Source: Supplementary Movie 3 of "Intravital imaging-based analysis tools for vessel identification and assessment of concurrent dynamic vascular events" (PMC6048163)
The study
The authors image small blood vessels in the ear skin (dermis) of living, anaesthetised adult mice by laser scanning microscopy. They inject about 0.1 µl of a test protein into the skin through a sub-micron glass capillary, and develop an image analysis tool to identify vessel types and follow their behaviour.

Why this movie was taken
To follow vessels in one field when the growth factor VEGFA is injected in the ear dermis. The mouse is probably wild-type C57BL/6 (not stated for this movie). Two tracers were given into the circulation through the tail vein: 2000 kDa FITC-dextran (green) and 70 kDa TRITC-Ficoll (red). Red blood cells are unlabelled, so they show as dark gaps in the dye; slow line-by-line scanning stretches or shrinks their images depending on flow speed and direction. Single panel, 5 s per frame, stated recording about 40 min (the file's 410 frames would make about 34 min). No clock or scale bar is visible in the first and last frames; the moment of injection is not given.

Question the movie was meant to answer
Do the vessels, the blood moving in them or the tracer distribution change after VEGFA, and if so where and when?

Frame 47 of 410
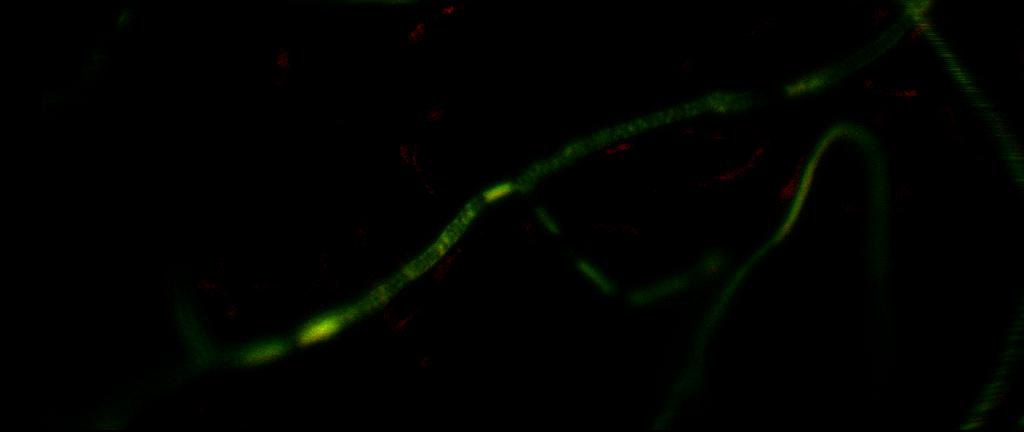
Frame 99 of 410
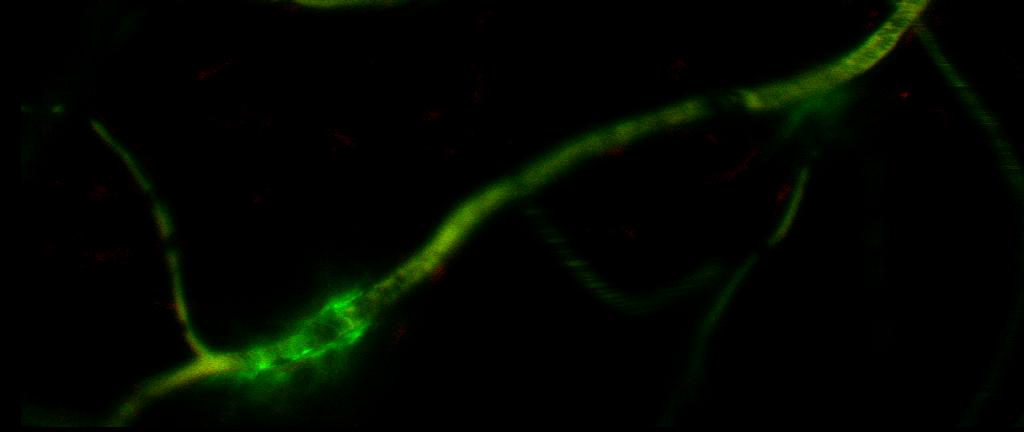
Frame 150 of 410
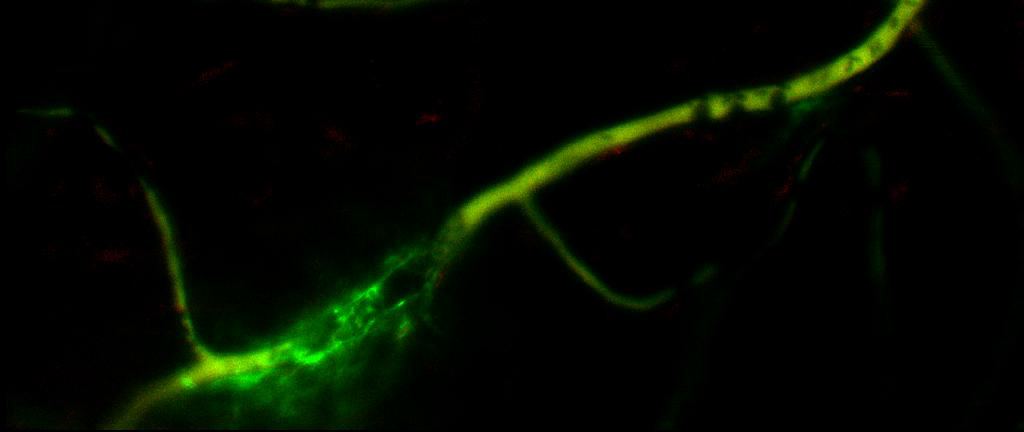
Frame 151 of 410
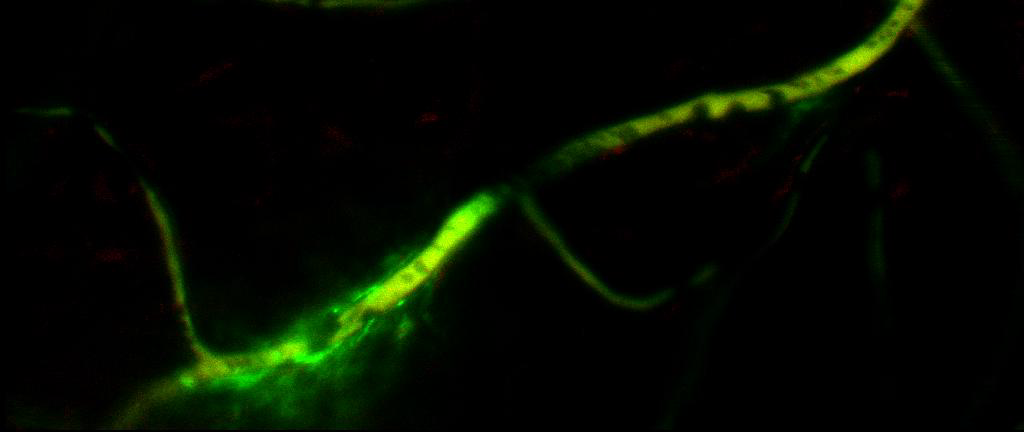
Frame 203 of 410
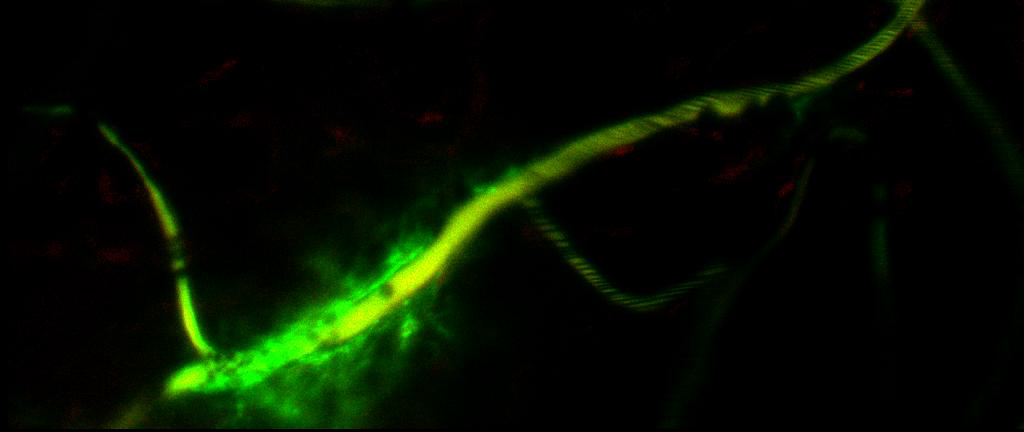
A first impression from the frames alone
Blood enters the leaky segment from both ends and packs into a cell plug, as if the wall were the outlet. Seen: plasma columns converge from the bend and from the branch-point side. The lumen between them loses its Ficoll signal and becomes dark, while dextran persists around the wall. Inference: with inflow from both ends and no visible exit, fluid must cross the wall or swell the segment, so filtration could concentrate red cells until the vessel blocks itself. That would be a local negative feedback limiting a leak. Drainage through an out-of-plane branch, or compression, could look similar.

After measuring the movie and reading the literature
A leaking vessel plugs itself, then bursts open
In one skin vessel leaking after VEGFA, blood creeps into the leaky stretch from both ends for about two minutes, the lumen between darkens with closely packed unlabelled material (probably red cells), and part of this plug is then suddenly pushed out downstream.

What cannot be tested comes first. This is one vessel in one mouse, unlabelled, in one plane. Cell identity, a hidden outlet and any effect on leak are out of reach, and the one mechanism test that could be run was inconclusive.

The first reader's observation is right. After VEGFA, dextran appears outside one stretch of the main vessel from about frame 82-87. A Ficoll-poor patch forms in the lumen beside that leak by frames 98-103. At frames 111-112 flow there stops. Until about frame 136, bands of plasma and cells move in from both sides, about 7 px/frame from the bend and 3.5-5 px/frame from the branch-point side, slowing almost to rest. Bands entering from the bend disappear at a fixed plug edge. Lumen Ficoll between the columns falls from 14 to below 2 grey levels, while dextran persists.

The end was not described by the first reader. In frames 147-150 plasma from the bend side opens a channel along the lower wall; at 150-151 part of the plug is thrown downstream as a dark granular slug, leaving a remnant. That suits packed red cells better than a firm clot. A second closure, about frames 184-228, is less clean, because the plug then sits on the bend junction, where a side capillary could drain it.

The interpretation is partly supported. A closed segment fed from both ends must swell or lose fluid. For fluid loss: the site visibly leaks, and a closed plasma stub later brightens. Against or undecided: the red velocity gradient on the left has an interval including zero, it varies with lateral position, the right shows none, and the control is not zero. Part of the segment widens. Wall spacing elsewhere changes little, but is noisy. No hidden branch is visible in mean images.

The trigger is open. Dark objects stay fixed near a second leak while blood passes, so adherent leukocytes or platelets may start or hold the plug. Negative feedback on leak is not supported: dextran beside the closed stub still rose.

The paper does not report this in what I read; Fig. 5 shows dilation and averaged velocity. The only other VEGFA movie keeps flowing in its leaking vessel. Stasis in leaking vessels and red cells drifting toward a block are classical ideas (established knowledge, not read here). I score it as one clear new case of a known kind.

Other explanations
(a) Plug begun or held by adherent leukocytes or platelets, red cells stacking behind (about 30%, may coexist). For: the dark zone begins at the leak point; dark objects stay fixed at s about 680-760 beside a second leak from about frame 100 to 265 while blood passes; a remnant survives release. Against: the right part leaves quickly and looks granular and fluid. Unlabelled, so undecided.
(b) Inflow taken up mainly by swelling (about 30% as the main sink). For: widening at s=340-355. Against: little net change in wall spacing elsewhere, but that measure is noisy.
(c) Hidden out-of-plane outlet (about 10%). Against: no side branch between bend and branch point in mean or maximum images of frames 1-80. One plane, so not excluded. In the second closure the bend capillary is a visible possible outlet.
(d) Compression by edema or injection, here or in an unseen piece (about 5%). Against: the segment is not narrowed.
(e) Focus or display artefact for the motion (below 5%): cannot make oppositely moving bands or an ejected slug; focus does affect the intensities.
Percentages overlap because trigger (a) and sink (b) are separate questions.

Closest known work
Opened: PMC6048163 (source). Same: VEGFA leak with slower blood in the same movie. Differs: gives averages, does not describe stasis, two-ended inflow or release. No other paper on this was successfully opened.
Tried, unavailable: PMC2480489 (Nagy et al. 2008); recalled to describe red-cell packing and sluggish flow in VEGF-induced leaky vessels, a lead only.
Not opened, listings only: PMC4425974 (capillary hydraulic conductivity); PMC5747476 (transient red-cell occlusion in zebrafish without leak); PMC11097549 (neutrophil plugging with leakage in diabetic retina).
From established knowledge, not read: the Landis method, where red cells drift toward a block as fluid filters out, and classical inflammatory stasis. A recalled model of leakage raising local hematocrit (Sun, Jain and Munn 2007) was not returned.
Left as possibly new: the time course of two-ended filling and sudden partial clearance at one VEGFA leak site. Eight keyword searches of titles and abstracts are a weak test of novelty.

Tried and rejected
Velocity-versus-position fit for filtration: inconclusive (red CI includes zero, right side null, control not zero, varies with lateral position). Fluid volume budget from wall peaks and FWHM: too noisy to decide between swelling and filtration. Automatic right-front threshold failed before frame 135 because of the brightness step. Negative feedback on leak: not supported, dextran beside the stub still rose in the second closure. Absolute units avoided, as pixel size is not given for this movie. Duplicate frames, aliasing and focus rejected as the cause of motion.

